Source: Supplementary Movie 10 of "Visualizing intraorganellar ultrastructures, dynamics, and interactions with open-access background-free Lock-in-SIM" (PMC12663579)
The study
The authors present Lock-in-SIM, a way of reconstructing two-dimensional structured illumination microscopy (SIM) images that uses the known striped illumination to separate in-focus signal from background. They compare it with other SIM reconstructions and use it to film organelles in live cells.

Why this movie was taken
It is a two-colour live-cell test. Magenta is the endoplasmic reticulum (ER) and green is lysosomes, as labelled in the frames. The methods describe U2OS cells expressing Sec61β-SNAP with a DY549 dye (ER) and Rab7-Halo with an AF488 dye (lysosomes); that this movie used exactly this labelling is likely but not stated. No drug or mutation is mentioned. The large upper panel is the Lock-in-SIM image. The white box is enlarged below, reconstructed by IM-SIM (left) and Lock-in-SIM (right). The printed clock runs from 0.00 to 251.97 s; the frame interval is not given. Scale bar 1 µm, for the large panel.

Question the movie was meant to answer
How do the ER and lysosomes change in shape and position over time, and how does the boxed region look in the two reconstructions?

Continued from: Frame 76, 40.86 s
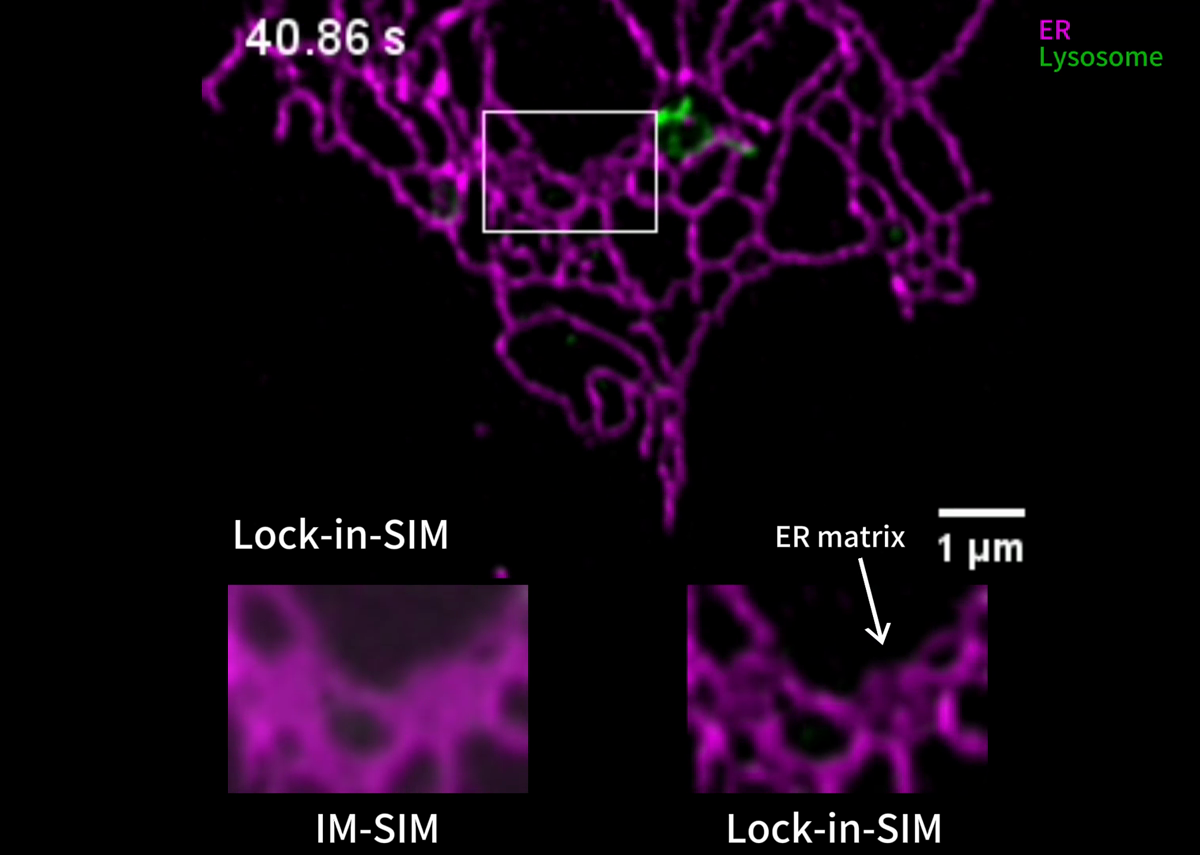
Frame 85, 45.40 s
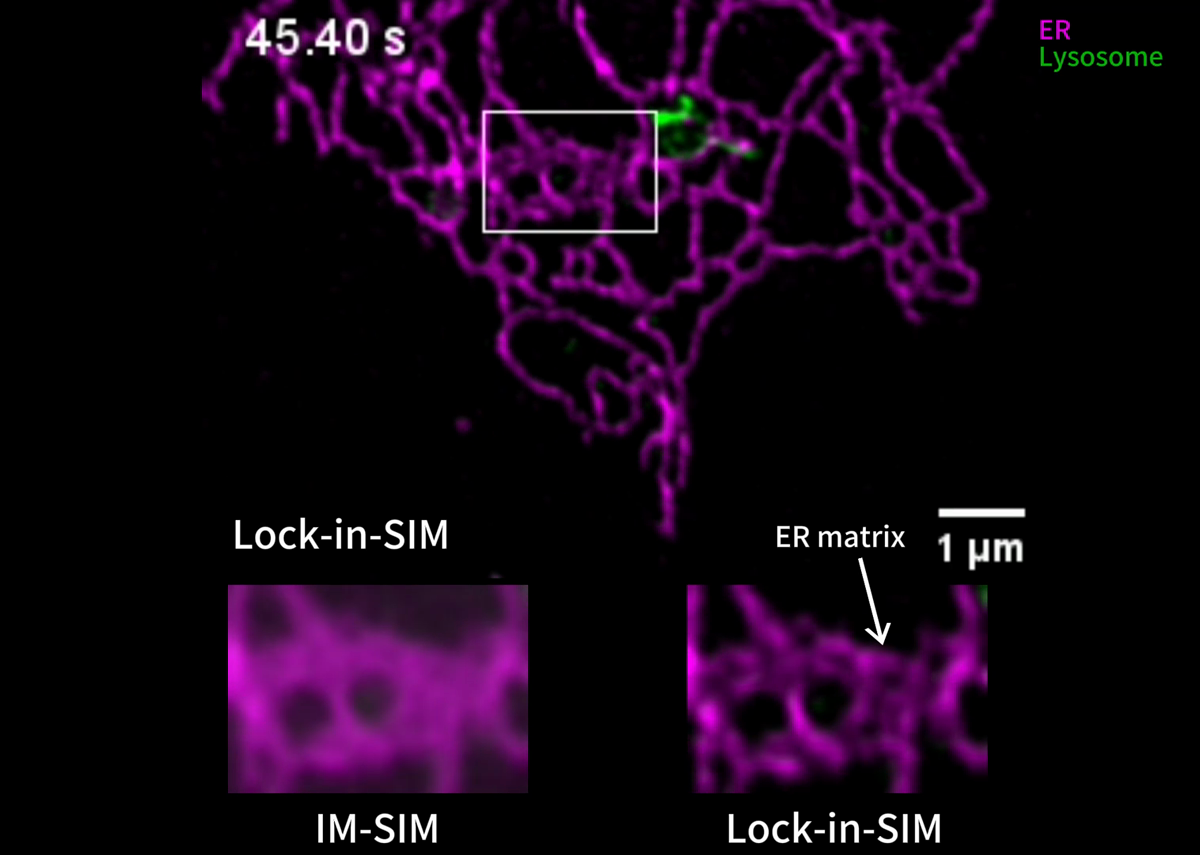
The ER extends its matrix inward, converting the V-shaped gap at its inner edge into packed membrane. By 43.13 s a strand spans the gap, with an angular polygon beneath it and another nearer the cell margin. By 45.40 s both are rounder openings about 0.35 µm wide, set in a fine tangle whose edge lies roughly 0.3 µm farther inward. New tubules and fused junctions probably subdivide the space, with membrane drawn from neighbouring strands, though ER entering focus could contribute. IM-SIM shows these openings as holes in an almost uniform sheet. A faint Rab7-type spot stays inside one opening, but is too dim to suggest it drives the change.

At the right flank, a polygon wall shifts outward to the tip of the free tubule, as if their shared junction zipped along it. The outermost ER tip nearly stalls, advancing about 0.05 µm, so its earlier steady growth was episodic. The large lysosome's cap elongates again while its ring stays put.

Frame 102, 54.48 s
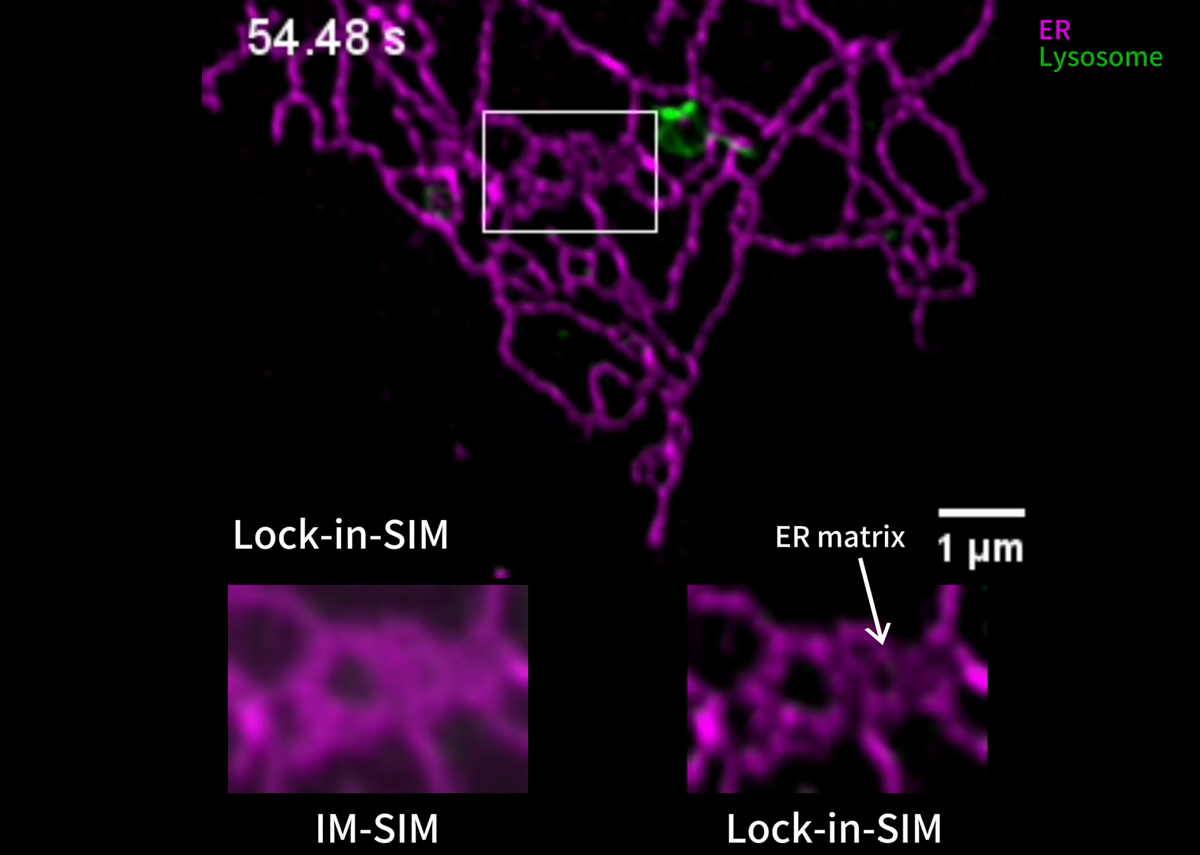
The ER keeps its matrix but turns over the openings inside it, so the structure outlasts its individual meshes. By 47.67 s the opening nearer the cell's left flank has closed and its neighbour has shrunk. One round opening, roughly 0.3 µm wide, remains among fine pores by 54.48 s, while a mesh about half a micrometre across opens at the matrix's inner corner on the left-flank side. Sliding junctions and new fusions probably redistribute membrane, though focus shifts could hide strands. Faint Rab7-type signal stays in the surviving opening, dimmer at the end but still above that in a neighbouring pore. A small late endosome may sit there, but the signal is too near background to say whether it holds the opening.

Below the large lysosome, the ER loses a cross-strand, merging two polygons into a long opening of about 2 µm; breakage or junction sliding could do this.

On the outer stalk, a free branch curls into a small loop, probably by fusing with the stalk, as the tip advances only slightly. The right-flank free tubule grows about 0.3 µm. The large lysosome barely moves, so towing still cannot explain these changes.

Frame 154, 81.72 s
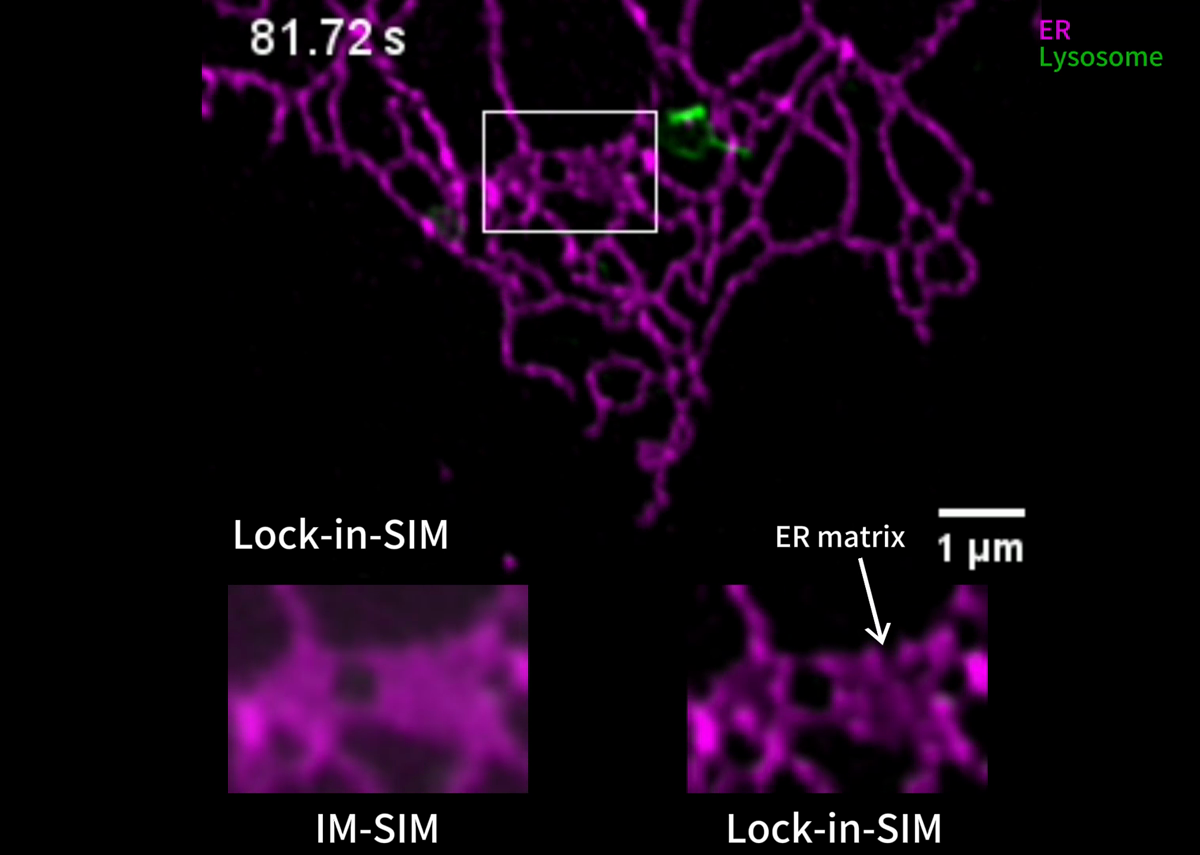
The ER holds its matrix for another 27 s by continually remaking its holes, while the outer network loosens. In the box, the main opening narrows to less than 0.2 µm by 59.02 s, is about 0.3 µm wide again by 61.29 s, and then shifts and changes shape inside the patch. Its pores are therefore not fixed, which suits a dynamic mesh of tubules, although true ER sheets can also carry moving nanoholes (PMC6314542). Faint Rab7-type signal recurs in this hole, strongest near 68 s, so a small late endosome may occupy it. The polygon at the box's inner corner collapses into the matrix, leaving one tubule feeding that side.

Near the tip, the big polygon parts at 63.56 s and the gap widens by 65.83 s, leaving a free tubule end on one side and a ring with a short tail on the other. Its wall probably broke or lost a junction, though a strand leaving focus could look similar. The outermost tip retracts about 0.25 µm and its straight stalk kinks, suggesting that whatever was pulling it let go.

Below the large lysosome, new cross-strands divide the long opening into small meshes. The lysosome itself stays put, while its left-flank neighbour moves about 0.25 µm toward the cell edge.

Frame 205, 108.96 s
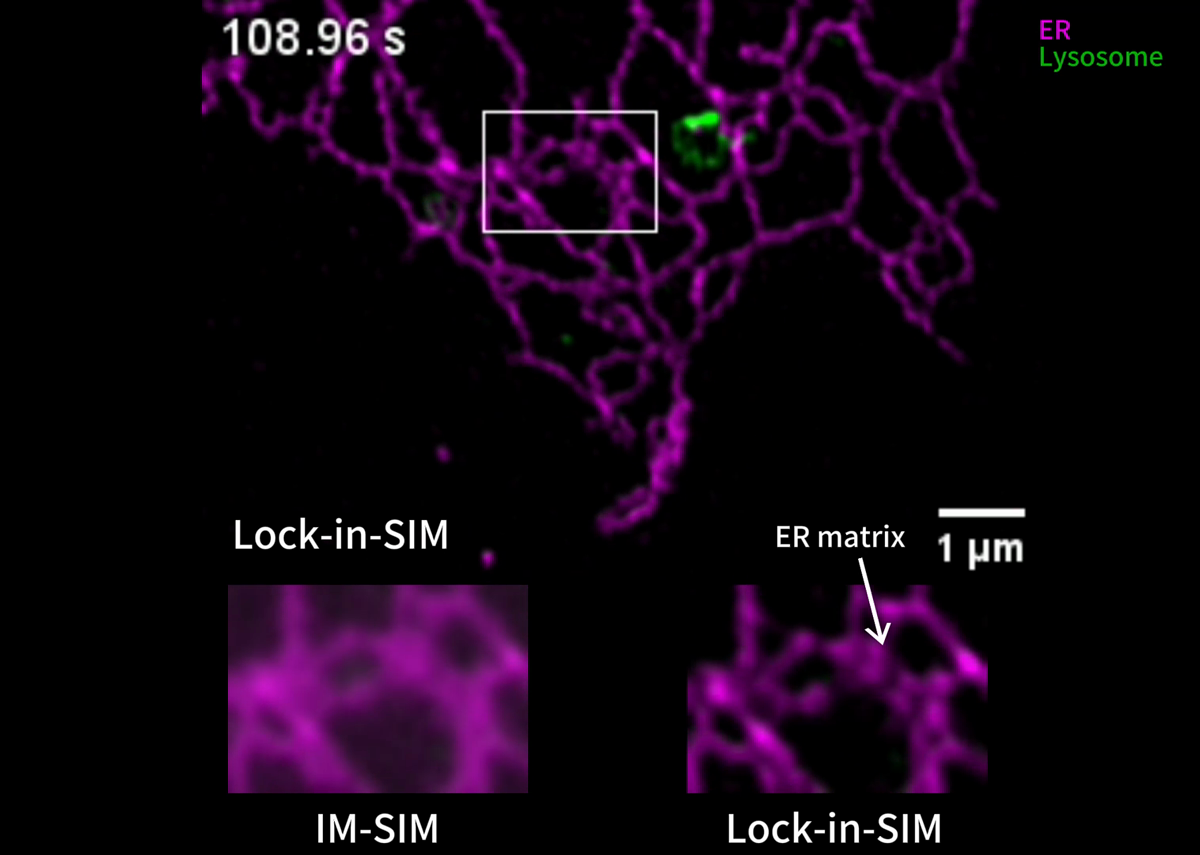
The ER is dismantling much of its matrix, turning the packed patch back into tubules around wider polygons. The opening beneath it grows from about 90 s to roughly 0.8 µm wide. The round hole persists, changing shape, until 106.69 s; by 108.96 s its lower wall is interrupted, leaving a blunt free end, and a strand arches over a new mesh toward the lysosome. Fewer junctions, with tension drawing membrane into longer tubules, would explain this, though strands leaving focus could contribute. So the matrix is a temporary state of the network.

Near the tip, the free tubule reaches the ring's tail by 97.61-99.88 s and stays joined, closing the gap, as expected if it searched and fused. The outermost stalk thickens into paired strands and small loops while its tip swings about 0.4 µm sideways; the right-flank tubule extends about 0.5 µm.

The large lysosome moves about 0.15 µm away from the box, along the line of its thin process. The tip of the process stays almost fixed through 104.42 s, so the stretch between tip and body shortens to about 0.3 µm: the body closes on a held tip, as if drawn toward it. At 108.96 s the process bends and its tip lies about 0.2 µm farther inward than at 106.69 s, so this membrane tubule is still present and changing direction.

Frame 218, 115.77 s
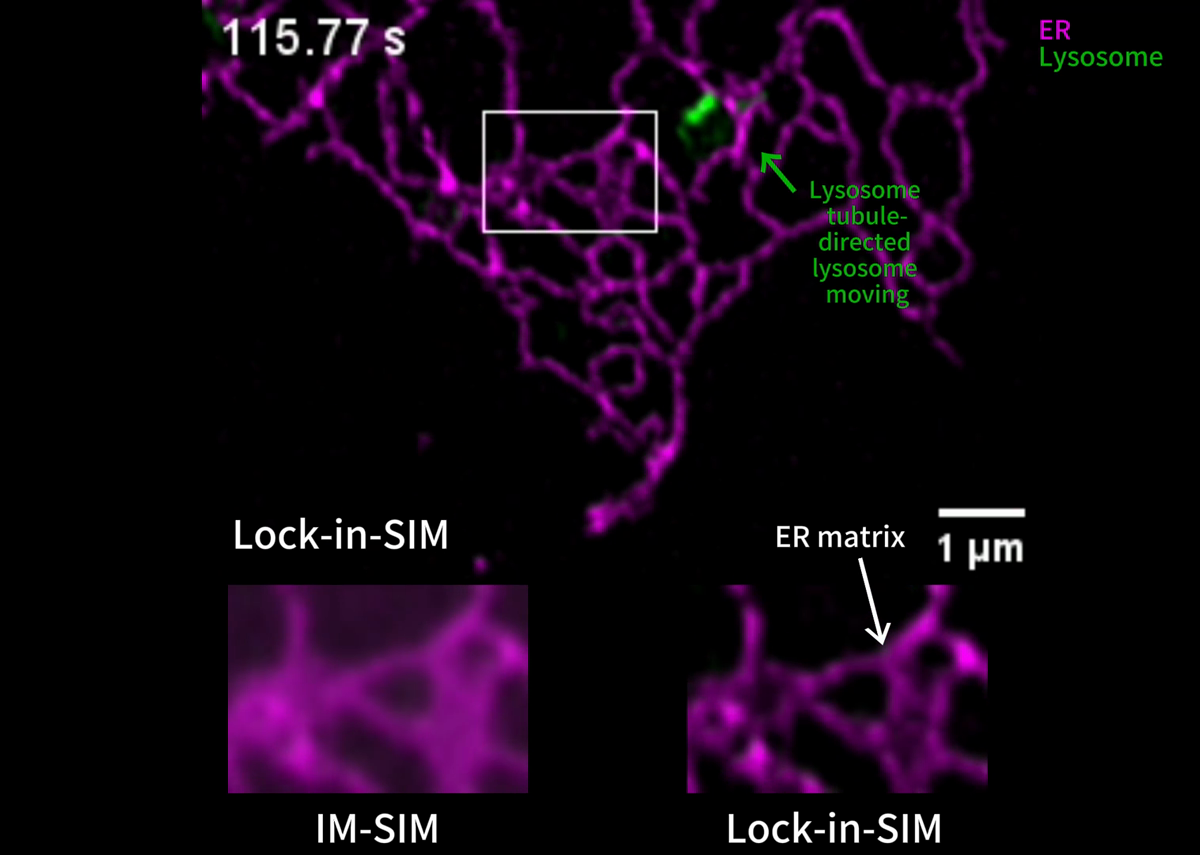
The large lysosome's membrane tubule points more and more toward the cell interior, and its body follows. By 111.23 s the tip lies about another 0.2 µm inward, while the body holds within about 0.05 µm through 113.50 s. By 115.77 s the body has shifted about 0.15 µm the same way, its cap tilts toward the tubule, and the tip lies farther inward still. The authors label this "tubule-directed lysosome moving". In other cells, lysosome tubules extend along microtubules and need them (PMC10203878), so motors pulling the tubule could lead the body; here the order fits, but one small step cannot prove the cause. An ER strand crosses the tubule near its base and comes to lie along the body's far side, so ER contact could also guide or restrain it.

The ER continues turning matrix into simpler mesh. By 111.23 s the broken wall is closed again, the opening flattens by 113.50 s, and by 115.77 s straight tubules frame a triangle about 0.5 µm wide. Fusion followed by junction sliding under tension would fit. Dense matrix remains on both flanks.

At the outer stalk, paired strands thin toward one tubule as membrane gathers into nodes, and a side strand bridges to the neighbouring ring's tail, probably by fusion.

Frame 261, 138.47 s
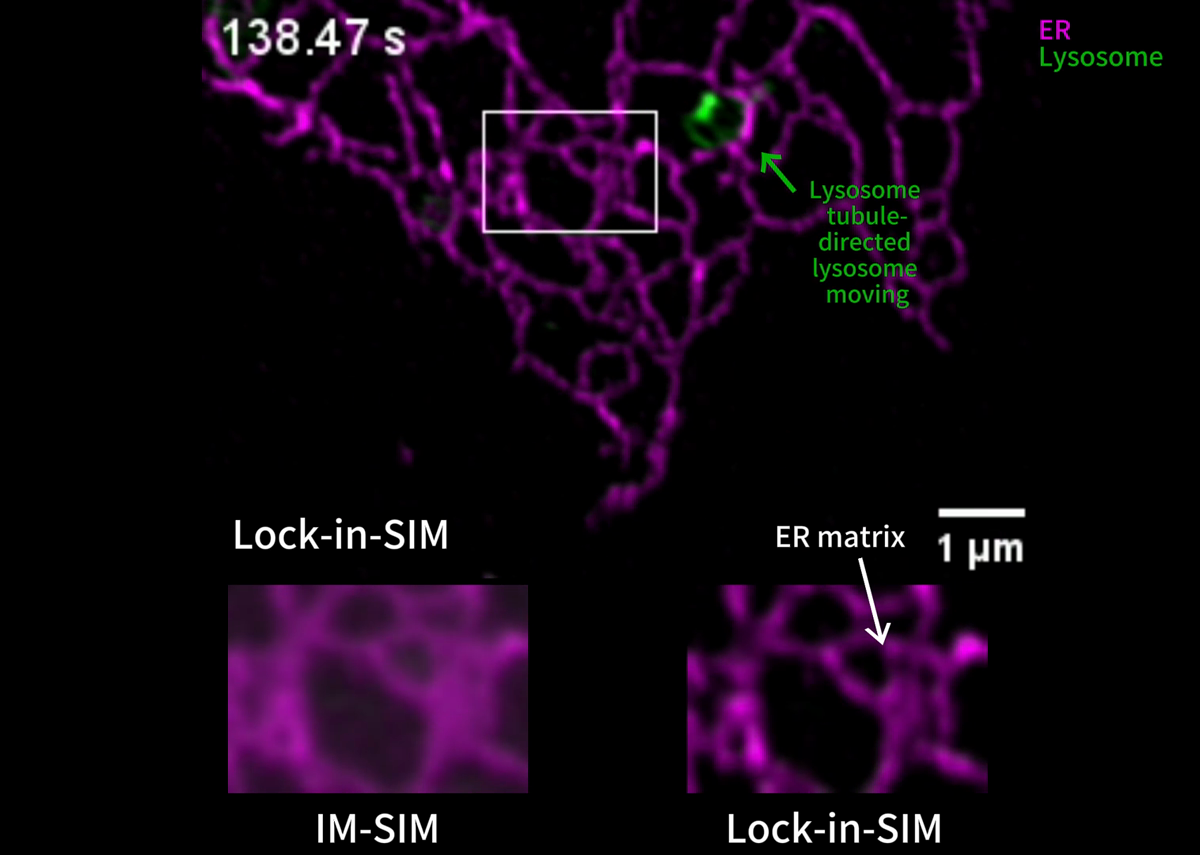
The ER keeps converting the boxed matrix into open polygons, first by shrinking meshes and then by adding tubules. By 122.58 s the triangle contracts to a small mesh against the lysosome-side matrix, linked to the opposite flank by a narrower bridge. Junctions sliding under tension would do this. As that bridge shifts toward the cell interior, the opening beneath widens to about 0.8 µm by 138.47 s. From 133.93 s, strands appear above it and enclose further meshes, probably new tubules that grew and fused, though strands coming into focus could contribute. Packed membrane survives on both flanks, so the matrix is only partly dismantled.

The large lysosome advances only about 0.1 µm toward its short tubule, so tubule-led transport remains a direction rather than a run. From 118.04 s its ring resolves into a round compartment with a narrow crescent beside it on the box side, either a second late endosome docked there or an internal fold of the Rab7-type membrane. An ER strand lines the body's far side and crosses the tubule's base.

At the outer stalk, the bright nodes dim and thin, and the bridge to the ring's tail parts by 138.47 s, so that contact was short-lived. The right-flank free tubule retracts roughly 0.2 µm.

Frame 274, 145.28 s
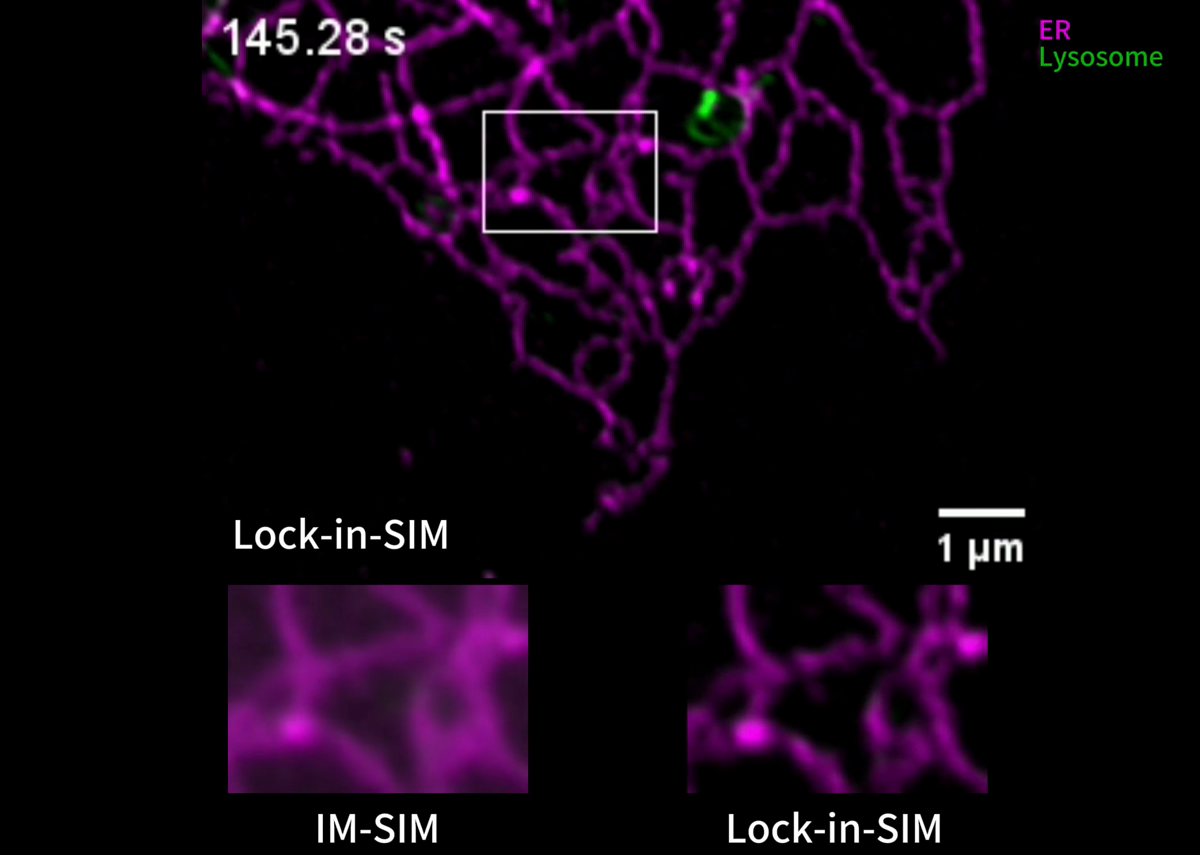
The ER nearly completes the change from matrix to open mesh in the box, and it does so fast. Through 140.74 s packed membrane still holds both flanks; by 143.01 s the flank away from the lysosome has condensed to a single node about 0.25 µm across with clean tubules leading from it. By 145.28 s the small central mesh has lost its closed outline, a wide opening lies above a thin cross-strand, and the polygon below has shrunk as its lower wall shifts inward. Junction merging under tension, plus a broken strand, would explain this, though focus loss could hide tubules. Only the lysosome side keeps a loop of crowded strands.

Toward the left flank, a side branch that ended freely at 138.47 s, about 0.65 µm long, lengthens by 140.74 s and joins the neighbouring strands by 143.01 s, completing a crosswise line over 1 µm long. A searching tubule that met and fused with its neighbours would do this, though strands entering focus could contribute. Below the lysosome, the sagging polygon wall straightens, as taut membrane would, while a thick strand opens into small loops. The stalk and ring tail appear to touch again. The lysosome and its cap stay put, so its tubule produces no further run here.

